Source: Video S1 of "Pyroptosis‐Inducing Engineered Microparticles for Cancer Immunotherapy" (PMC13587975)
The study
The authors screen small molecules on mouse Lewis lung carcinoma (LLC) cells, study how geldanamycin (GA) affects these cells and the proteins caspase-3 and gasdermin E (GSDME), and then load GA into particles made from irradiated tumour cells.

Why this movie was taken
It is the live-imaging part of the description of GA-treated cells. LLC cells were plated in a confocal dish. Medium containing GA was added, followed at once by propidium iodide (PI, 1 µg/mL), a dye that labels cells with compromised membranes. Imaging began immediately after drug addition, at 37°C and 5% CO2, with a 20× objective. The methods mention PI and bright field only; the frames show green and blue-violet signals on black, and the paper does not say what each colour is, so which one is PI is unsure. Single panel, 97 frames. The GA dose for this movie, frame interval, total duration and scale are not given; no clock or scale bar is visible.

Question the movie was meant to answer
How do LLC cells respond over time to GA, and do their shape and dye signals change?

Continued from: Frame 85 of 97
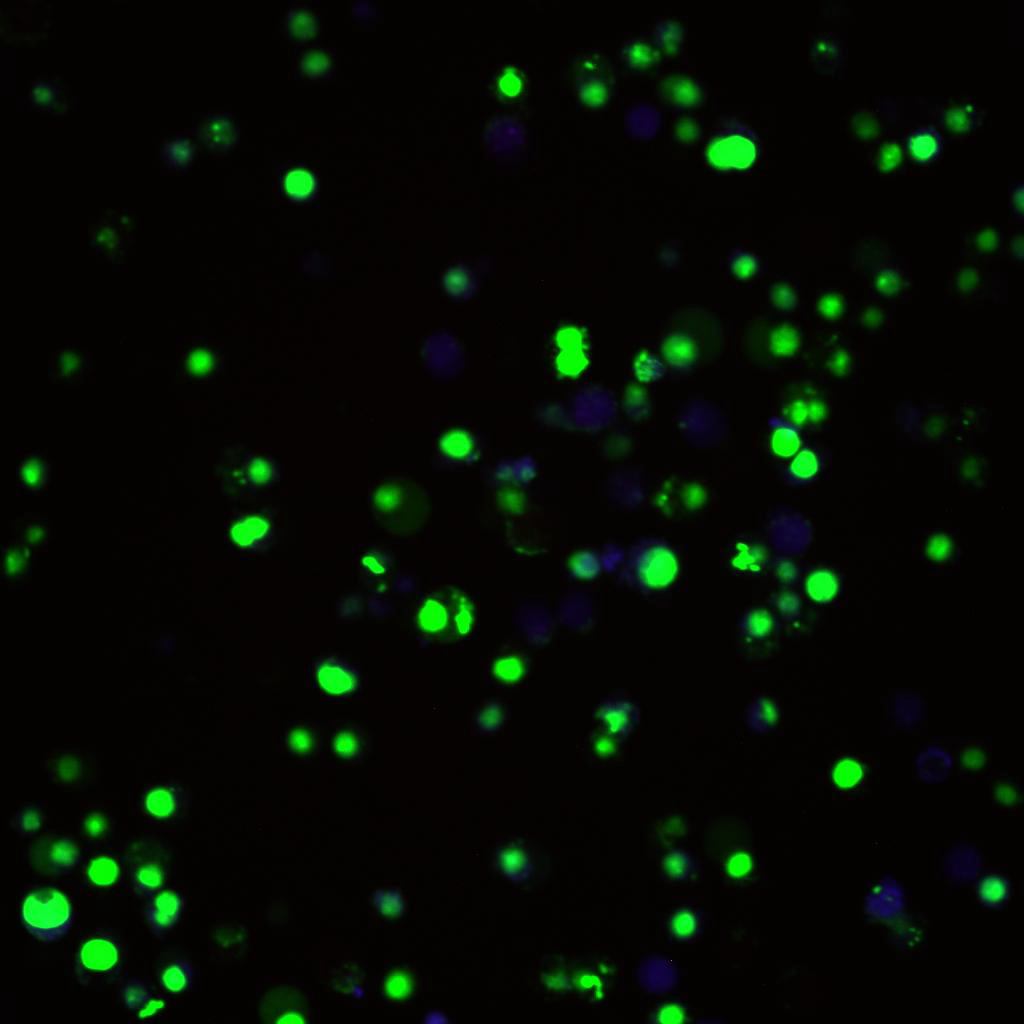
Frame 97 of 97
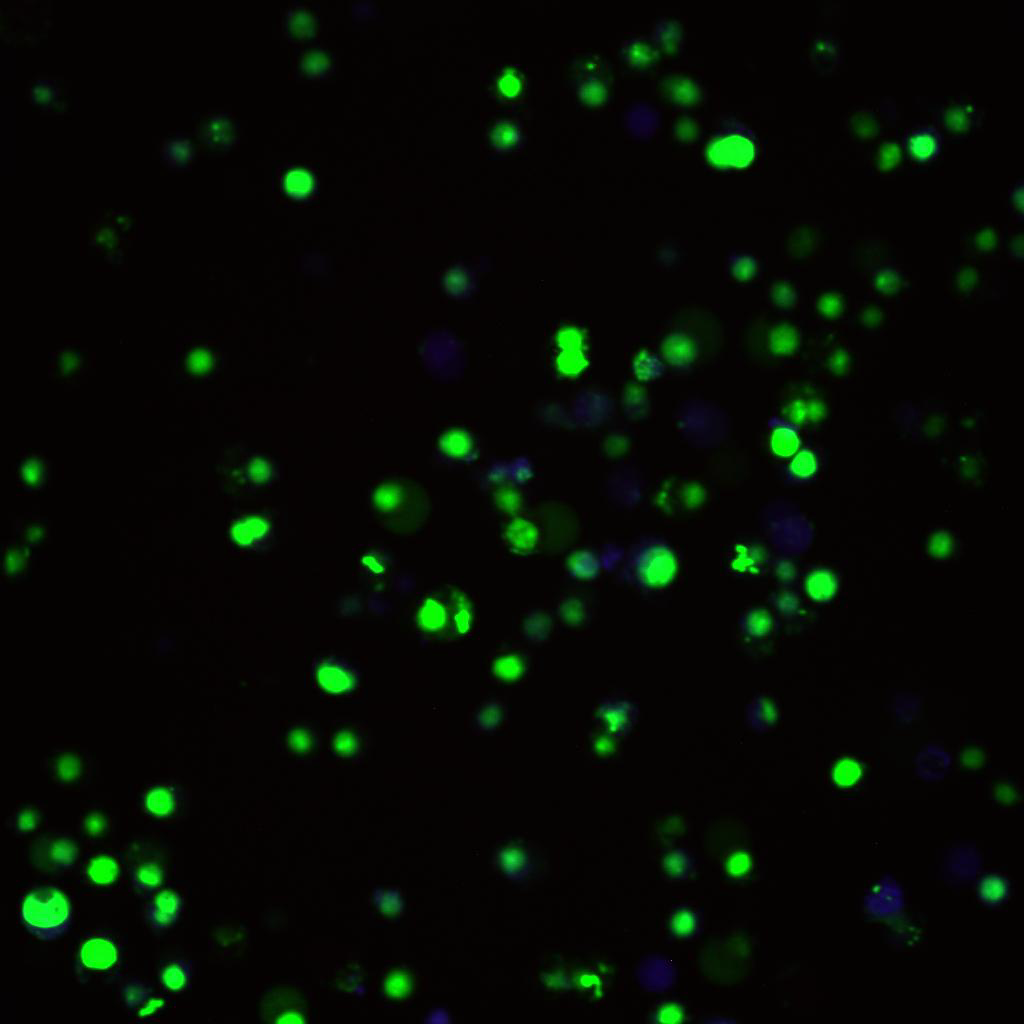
Membrane failure continues to the end of the movie, with at least six more cells staining, and the granule-dotted rim is now clearly one of them. A mottled, nucleus-sized body takes on the putative PI signal inside the rim from about frame 89 and is bright by 97, while a pale balloon becomes visible beside it at about the same time. The cell was therefore still keeping the dye out until late. Its balloon may have formed as it failed, though an undyed balloon could have been missed. Near the bottom, another faint patch becomes a wide, weakly stained balloon over frames 93 to 97, and near the upper right a nucleus appears at 96 where almost nothing was visible.

Other cells fail without such ballooning. The diffuse cell below the bright cell at upper centre converts gradually over frames 86 to 91. An adjacent diffuse pair below centre collapses at frames 92 to 93, each losing about half its body signal as weaker nuclear staining emerges; one neighbour follows the other within a frame, which may be chance.

A neighbour near the centre is starting to fail: it loses about half its diffuse signal after frame 85, far faster than the slow dimming of other diffuse cells, which may be bleaching or focus drift. Weak nuclear-type signal appears from about 94.

Several diffuse cells remain unconverted. The response is thus asynchronous and largely lytic-looking, but geldanamycin's role and GSDME pores remain unproven without controls or a direct reporter.

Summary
LLC cells lose their membrane barrier one by one rather than as a synchronised population. Geldanamycin blocks HSP90, and in other cells HSP90 inhibition can activate caspase-3, leading to apoptosis or to GSDME pores. This movie reports neither protein. Many cells already carry intense nuclear-type staining at frame 1, so much of the damage probably predates any drug effect. At least 27 further cells then gain the putative PI signal: about 13 by frame 49 and 14 afterwards, in irregular bursts (frames 1 to 13, 37 to 49 and 73 to 97) with lulls between. There is no net acceleration, and with so few cells the bursts could be chance. Two sequences recur. Some cells swell for many frames, mainly diluting their diffuse signal, before or while the nucleus stains; several pale balloons then hold their size, probably because water and ions have equilibrated. Others show no swelling and then collapse within a frame or two, losing up to two-thirds of the diffuse signal, sometimes as a brief visible cloud, as the nucleus fills. Several diffuse cells remain unconverted at frame 97. Times are frame numbers only, as the interval is unknown.

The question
The movie answers the question partly. It shows clearly that shape and dye signals change: cells become permeable asynchronously, nuclei fill, and cells either swell into pale balloons or collapse. Frames 1, 25 and 49 show the cell near the upper left going from a uniform diffuse body, to a swollen one with a denser centre, to an intensely stained nucleus. Frames 47, 48 and 49 show a cell below and left of centre bursting, with a cloud of contents beside it at 48. Frames 49, 73 and 97 show balloons forming or filling beside nuclei. This looks largely lytic, although late apoptotic leakage is not excluded. The movie does not show that geldanamycin causes it, because there is no untreated control, many cells are stained at the start, and PI's channel is unconfirmed. GSDME's role is untested, and caspase-driven secondary necrosis can also occur without GSDME [PMC12697764].

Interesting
1. At least six faint outlines with granular rims, already present at frame 1, gain stained nuclei between frames 39 and 97. They were therefore not empty ghosts but cells carrying little diffuse signal and still excluding the dye. That they stain is certain; why they lacked the diffuse label is not. Bright-field images of the same cells with a separate viability dye would show whether they were intact.

2. Some cells swell by up to about 40% in outline area while keeping most of their diffuse signal, whereas others burst without swelling. Swelling before DNA-dye entry, then sudden rupture, is also described in pyroptotic macrophages [PMC6294780], but it is not specific to gasdermins. The two sequences are clear in individual cells; whether they are two pathways is unknown. Dyes of different sizes, osmotic protectants, caspase inhibition and GSDME loss would test it. Slow dimming of the whole field may include bleaching or focus drift, so only abrupt losses should be read as leakage.

3. Several cells bear mobile bright granules beside a compact nucleus from frame 1. They could be nuclear fragments, RNA-rich bodies or dye-filled vesicles, possibly marking a separate death route. I am unsure. DNA, RNA and lysosome markers, combined with nuclease treatment of fixed cells, would distinguish these.

